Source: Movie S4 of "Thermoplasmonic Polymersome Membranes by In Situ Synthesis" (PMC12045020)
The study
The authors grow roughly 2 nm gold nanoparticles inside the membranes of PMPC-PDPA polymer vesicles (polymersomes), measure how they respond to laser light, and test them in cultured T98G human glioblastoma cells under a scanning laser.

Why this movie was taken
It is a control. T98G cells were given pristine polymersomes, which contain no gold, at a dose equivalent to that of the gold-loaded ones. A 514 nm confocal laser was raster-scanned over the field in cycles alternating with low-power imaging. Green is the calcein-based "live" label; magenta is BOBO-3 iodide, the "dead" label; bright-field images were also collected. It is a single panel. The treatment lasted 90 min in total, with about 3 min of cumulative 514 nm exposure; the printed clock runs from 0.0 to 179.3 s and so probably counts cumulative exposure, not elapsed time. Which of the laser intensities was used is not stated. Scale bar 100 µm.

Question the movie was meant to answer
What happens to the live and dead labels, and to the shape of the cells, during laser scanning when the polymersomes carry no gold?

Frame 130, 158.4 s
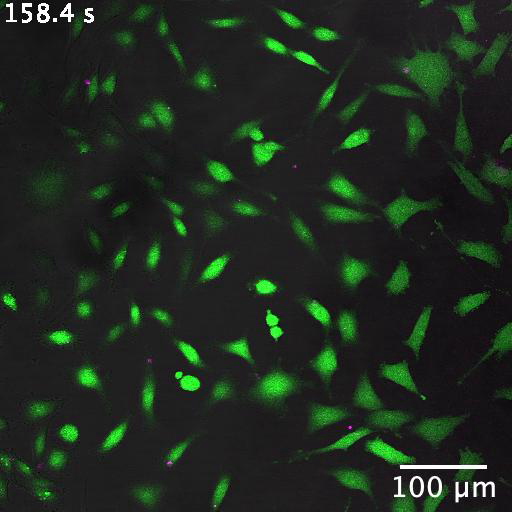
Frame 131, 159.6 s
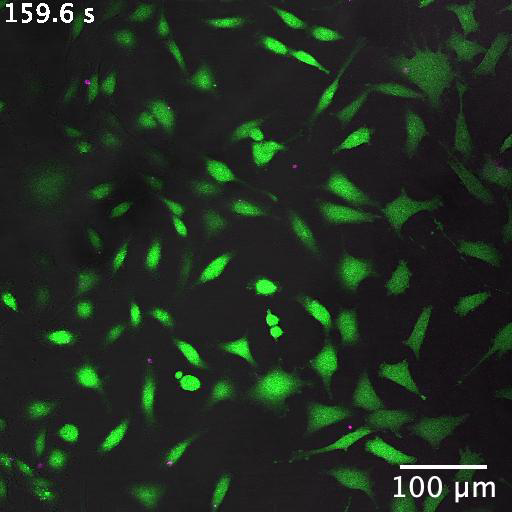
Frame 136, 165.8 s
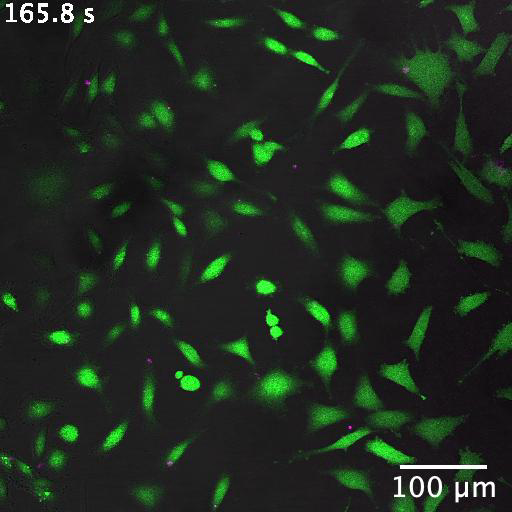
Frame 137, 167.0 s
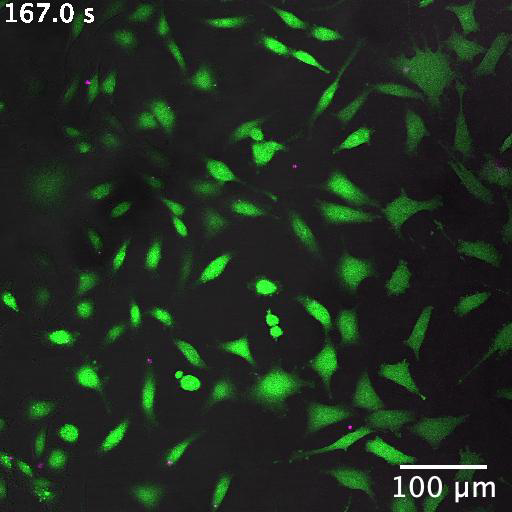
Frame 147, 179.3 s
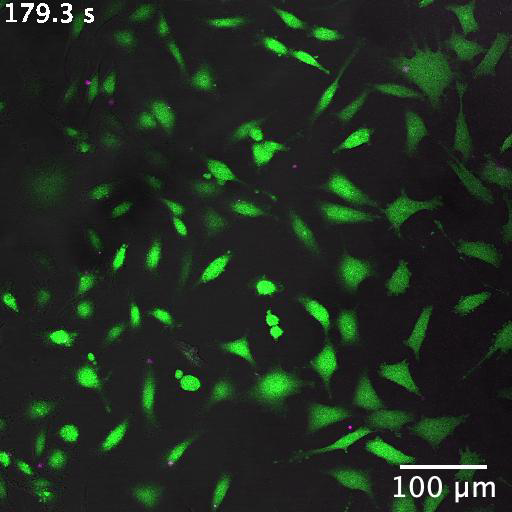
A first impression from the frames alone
One attached cell loses its calcein gradually with no nuclear BOBO-3, and its body turns grainy in place. Frames: from about 163 s this cell dims while its neighbours stay bright. By 179.3 s only a faint remnant is left, and a greyish granular texture shows where the filled body was. It did not bleb, round or detach visibly beforehand. Inference: a leak opened in a cell that still looked spread, a different route from the rounding and blebbing seen next to it. It is the only clear whole-cell loss in this gold-free control, so it bears on the background rate of death. The grainy texture suggests the cytoplasm itself changed and that dye did not simply bleach. Nuclear BOBO-3 may simply lag beyond the end of the movie.

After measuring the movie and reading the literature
One control cell leaks its live dye late
In the gold-free control, one attached tumour cell out of about 85 lost its green live dye over about eight minutes, much as dying cells do in the gold-treated movies; the recording stopped before the red dead dye would be expected to show.

What cannot be tested comes first: the movie ends at frame 147, so whether this cell took up BOBO-3, recovered or died is unseen, and one event cannot reveal its cause.

In the gold-free control 1 of 85 segmented T98G cells, spindle-shaped and attached, loses its calcein. The signal leaves its plateau at about frame 133, is half gone by 141 and below 12% at 146. The next lowest of the 85 ratios is 0.98. The field does not drift, the outline holds through frame 142, and neighbours keep their sharpness and brightness, so bleaching and defocus are poor explanations. At about 37 s per frame (90 min) the loss takes about 8 minutes.

Two details change. The grain is not shown to be a new cytoplasmic state: fine contrast falls with the green, and the remainder is most simply bright-field texture that the dye had covered. And a small calcein-free bulge appears at the edge in frames 145-147, after the leak.

The other movies account for the missing dead label. In S2 71 of 93 cells, and in S3 4 of 89, lose calcein; 64 and 4 of these later turn net magenta. Cells go grey and granular first. In S2 magenta follows the 12% point by a median of 5 frames (IQR 4-7); 1 of 71 showed it within 1 frame, and 55 of 56 followed for 15 frames had it by then. The S4 cell had one frame left, so its lack of BOBO-3 does not point to a special route.

Against this: S3 lags are shorter (median 2, 1 of 4 within one frame), the S4 cell's magenta is below the S2 lower quartile at the same stage, a looser magenta measure puts 16% of S2 cells positive within one frame, and residual green can mask magenta in a merged image.

An ordinary lytic leak caught at its start is about 85% likely. Seen: dye loss, timing and order. Inferred: membrane failure and death. One in 85 (about 1%) does not conflict with the 2-4% plotted for pristine polymersomes in Fig. 4F; S4 was at 0.8 mW/um2.

The paper reports sporadic dead control cells, and rupture beside blebbing in treated cells; Figs S19 and S20 do not show this cell. Nearest outside work is PMC5682879, where single pyroptotic macrophages lose cytosolic fluorescence within minutes and larger dyes enter later, although there a small dye entered first. The finding is real but ordinary; what remains is a caution about end-point counts.

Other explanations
1. Cell left the focal plane: about 2%. Against: bright-field body stays in place with visible fine detail; neighbours keep sharpness (median 1.00) and brightness. No z-data to exclude it outright.
2. Bleaching: about 1%. Against: 1 of 85 cells only; the others gain about 10%.
3. Calcein export or other loss from a cell with an intact membrane: about 7%. For: no BOBO-3 seen, and its magenta is on the low side for S2 and S3. Against: a fall to 6% in about 8 min with a bulge; 55 of 56 followed S2 leakers went on to take up BOBO-3.
4. Reversible leak with repair: about 5%. No recovery up to frame 147, but nothing later to test it.
5. A distinct death route special to gold-free cells: not supported; course lies within the S2 range. The difference from the rounded, budding neighbour is real, but the paper already describes mixed forms.
6. Display or compression artefact: excluded for the loss; it does contaminate fine grain and colour.

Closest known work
PMC12045020 (source, opened in passages and figures): same cells and stain; reports sporadic control death and rupture-type death, not this cell or its kinetics.
PMC5682879 (opened in passages), nearest outside paper: time-lapse of single macrophages in pyroptosis. Same: individual cells lose cytosolic fluorescence within minutes of permeabilisation, and larger nucleic-acid dyes stain later than small ones. Differs: GFP/tdTomato rather than calcein, gasdermin pores, and Sytox Blue enters 4-5 min BEFORE the proteins leave.
PMC7902632 (opened in passages): sub-lytic Triton in keratinocytes; calcein efflux and PI influx taken as membrane damage. Differs: confocal at 0 and 3 h, no single-cell lag.
PMC13017253 (abstract opening only): dye influx and calcein release listed as separate lysis assays.
PMC5007472 (abstract only): dynamic PI in bacteria.
Left as new: only the lag in frames for this stain and cell line, a property of the assay.

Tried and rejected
Search for other losses from five reference frames: none comparable in S4; two dim cells are slow faders; the lower-left cluster becomes speckled but stays green. A first lag measure (90th percentile of magenta) gave some negative lags, probably from other magenta inside the mask; by it, 16% of S2 cells were BOBO-3 positive within 1 frame of 12%, and the median lag was 6. Replaced by mean net magenta below -5: 1 of 71 within 1 frame, median 5. Both are given because they differ. The 80-to-12% duration in a check was spoiled by slow early fading and dropped. Red and blue planes alone could not judge texture because of chroma compression. A line profile across the bulge was unclear; a pixel box showed it. An earlier draft misread the S2 median lag as 4; it is 5.

